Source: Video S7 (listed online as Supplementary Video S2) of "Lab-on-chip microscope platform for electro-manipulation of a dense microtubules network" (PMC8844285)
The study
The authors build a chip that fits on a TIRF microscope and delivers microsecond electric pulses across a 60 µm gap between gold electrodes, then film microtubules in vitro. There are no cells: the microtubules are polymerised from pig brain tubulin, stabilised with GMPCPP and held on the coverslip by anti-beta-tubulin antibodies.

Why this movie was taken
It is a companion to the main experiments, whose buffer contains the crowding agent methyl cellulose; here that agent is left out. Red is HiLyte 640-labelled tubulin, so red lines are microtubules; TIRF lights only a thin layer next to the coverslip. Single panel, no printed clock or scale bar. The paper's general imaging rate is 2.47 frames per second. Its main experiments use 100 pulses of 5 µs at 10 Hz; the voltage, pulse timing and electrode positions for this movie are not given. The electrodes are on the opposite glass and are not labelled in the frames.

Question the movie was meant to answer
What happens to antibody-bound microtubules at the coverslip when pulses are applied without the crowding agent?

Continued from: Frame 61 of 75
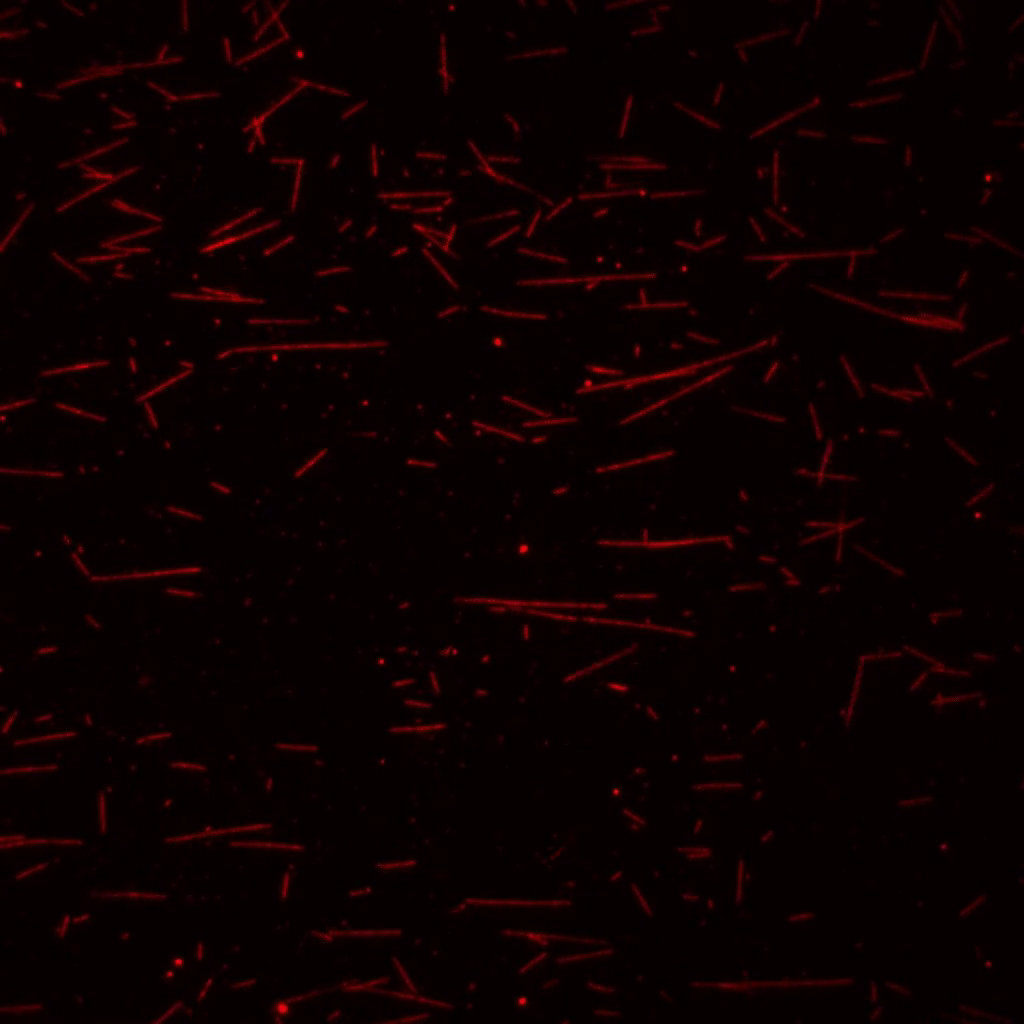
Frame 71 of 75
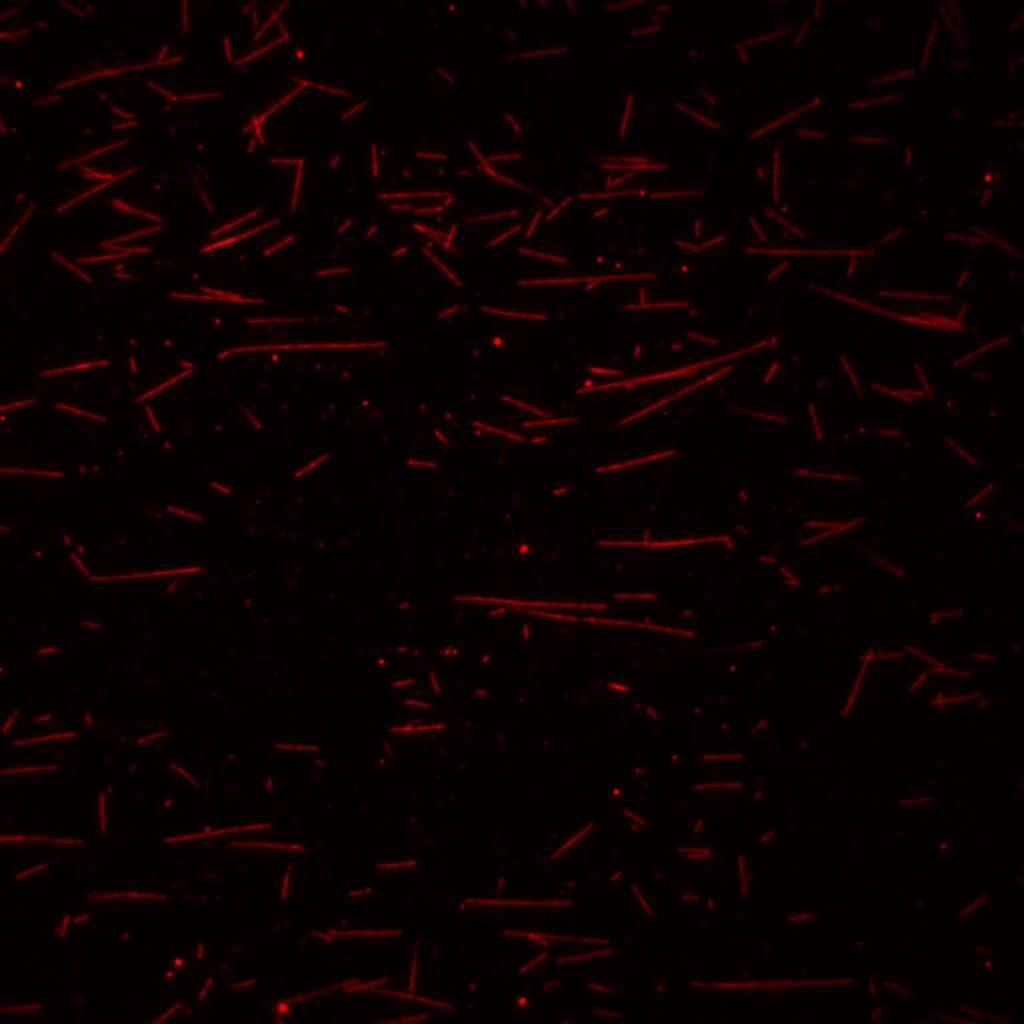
Release slows and the one-way pull fades: steep filaments still creep toward the angular chain's side early in this interval, but after about frame 65 their shifts no longer favour that side. That is roughly 10 s after the first sudden losses, about as long as 100 pulses at 10 Hz, so the pulse train has probably ended.

Filaments that had turned steep are among those let go, probably because few antibody bonds held them. Toward the right edge, the steep microtubule rotates at its contact with a flat filament, fades at a tilt, swings back, then is gone. The steep arm through the branched group below it also vanishes, as does the upright filament near the top, while their flat neighbours keep their length.

Capture happens too: in the lower centre, the tilted microtubule that had lifted from its upper end settles back in the same place and stays lit, so it was never fully free. The tilted one above it disappears, and a faint filament later appears to its right at a flatter angle, perhaps the same one carried over, perhaps a different one.

Under the long flat microtubule at the left, a short one swings from flat to steep early on, holds there, then dims; a short one near the bottom also turns upright, about its lower end. Survivors' intact lengths still favour tether failure, with no sign of general lattice breakdown.

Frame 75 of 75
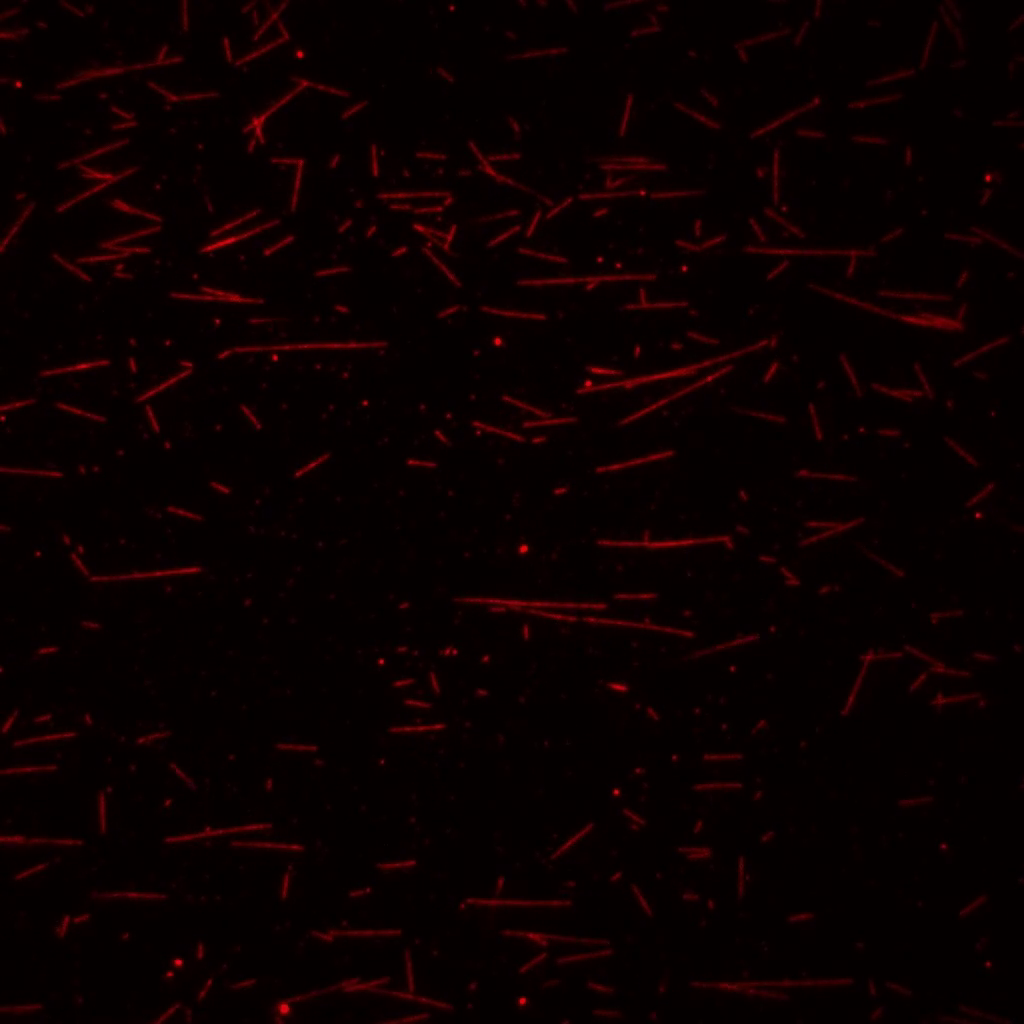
The wave of release has quietened: over these last four steps (about 1.6 s at the usual rate), I see no long microtubule leave, and the remaining motion is again pivoting about surviving antibody bonds, with no shared direction. Beneath the long flat microtubule at the left, the short one that had swung steep drops back to its old flat angle and then goes dark except for one spot, as a filament held at one end would once the pull stops. Just above the long, gently curved filament at left, a thin microtubule keeps its left end fixed while its right arm dips, levels and finally fades, as if lifting out of the TIRF layer. A faint segment near the upper left dims.

Some loose filaments settle instead. The faint one right of centre below, seen in the last note, now lies brightly lit along most of its length at a slightly steeper angle, so it was probably held near the glass and has landed more fully. A short filament left of centre also becomes evenly lit.

Overall, sudden lasting losses and a one-way slide followed a quiet start, while most survivors stayed whole. That favours failed tethering over wall disassembly, triggered by the pulses, as the authors also state, and probably made easier without methyl cellulose. The quiet start serves as a before-pulse baseline, but the movie carries no pulse marker and cannot show whether released filaments stayed intact.

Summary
GMPCPP-stabilised microtubules lie on glass, each held by however many anti-β-tubulin antibodies happen to grip it. At the usual 2.47 frames per second, for roughly the first 16 s (frames 1 to 40) nearly all keep their place and length, while loosely held ones pivot or dip in and out of the thin TIRF layer. At frame 41 the loss of lit filament between frames jumps several-fold, and by frame 45 several microtubules, short and long, have gone. At the same moment steep filaments begin to slide lengthwise toward one side of the field, across the majority orientation, and some filaments held at one end swing so that their free end points there. Losses and the slide continue through about 24 s (frame 61). The slide loses its direction after about 26 s (frame 65), release slows, and no long filament is seen leaving in frames 71–75. About a quarter of the originally lit filament area is dark by the end, from release and from displacement. Most emptied sites stay empty, a few filaments settle again, and those that stay keep nearly their whole length. The antibody hold therefore probably fails under a one-way pull, rather than the tubulin wall breaking down generally.

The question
The movie answers it largely. Without the crowding agent, a minority of antibody-bound microtubules suddenly slide, turn, lift and leave the surface, while most stay attached with their length unchanged. Frames 1 and 21 show the stable start, frames 41–51 the onset of lasting losses, frame 61 the turned and shifted filaments, and frame 75 the thinned but largely intact network. The authors' supplement gives this movie as a demonstration of detachment under pulsed fields without methyl cellulose, and their much denser Supplementary Video S1 also changes abruptly at frame 41, so the pulses very probably start there. The quiet first 40 frames act as a before-pulse baseline. The movie has no pulse marker or separate no-pulse control. It cannot show whether released filaments stay whole in solution or, by itself, what methyl cellulose changes.

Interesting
1. Steep filaments slide one way. Between frames 41 and 65, about 19 of the 23 steep filaments seen to shift moved toward the same side; before and after, there was no such bias, and flat filaments did not drift. Microtubules have negative electrophoretic mobility (PMC11687780), so this could be a pull toward the anode, or flow caused by the pulses. Confident of the direction, not of the cause. Reverse the pulse polarity, and add neutral beads to see flow.

2. Filaments along the majority direction survive better. Of filaments or touching groups within 15° of it, 8 of 70 lost most of their original footprint, against 26 of 59 lying 30° or more away. Losses are also heavier left of and below centre than near the top, but the angle effect holds in both upper and lower halves. Filaments laid down by loading flow may gain more bonds, or the pull may act best along steep ones, and some steep ones count as lost because they slid. Rotate the electrodes relative to the loading flow.

3. The gap beside a bright spot in the long flat filament of the upper centre (frames 21 and 45) is probably not breakage. In frames 41–43 an overlapping filament that had bridged two others swings off, and the left one's right end moves freely. Fairly sure; sparse two-colour labelling would settle it.

4. The wave lasts about 10 s, matching 100 pulses at 10 Hz. Loss of the shared direction near frame 65, while loose filaments still pivot, favours pulses ending over weakly held filaments running out. Moderately sure. Record a trigger, give a second train, and vary antibody density.

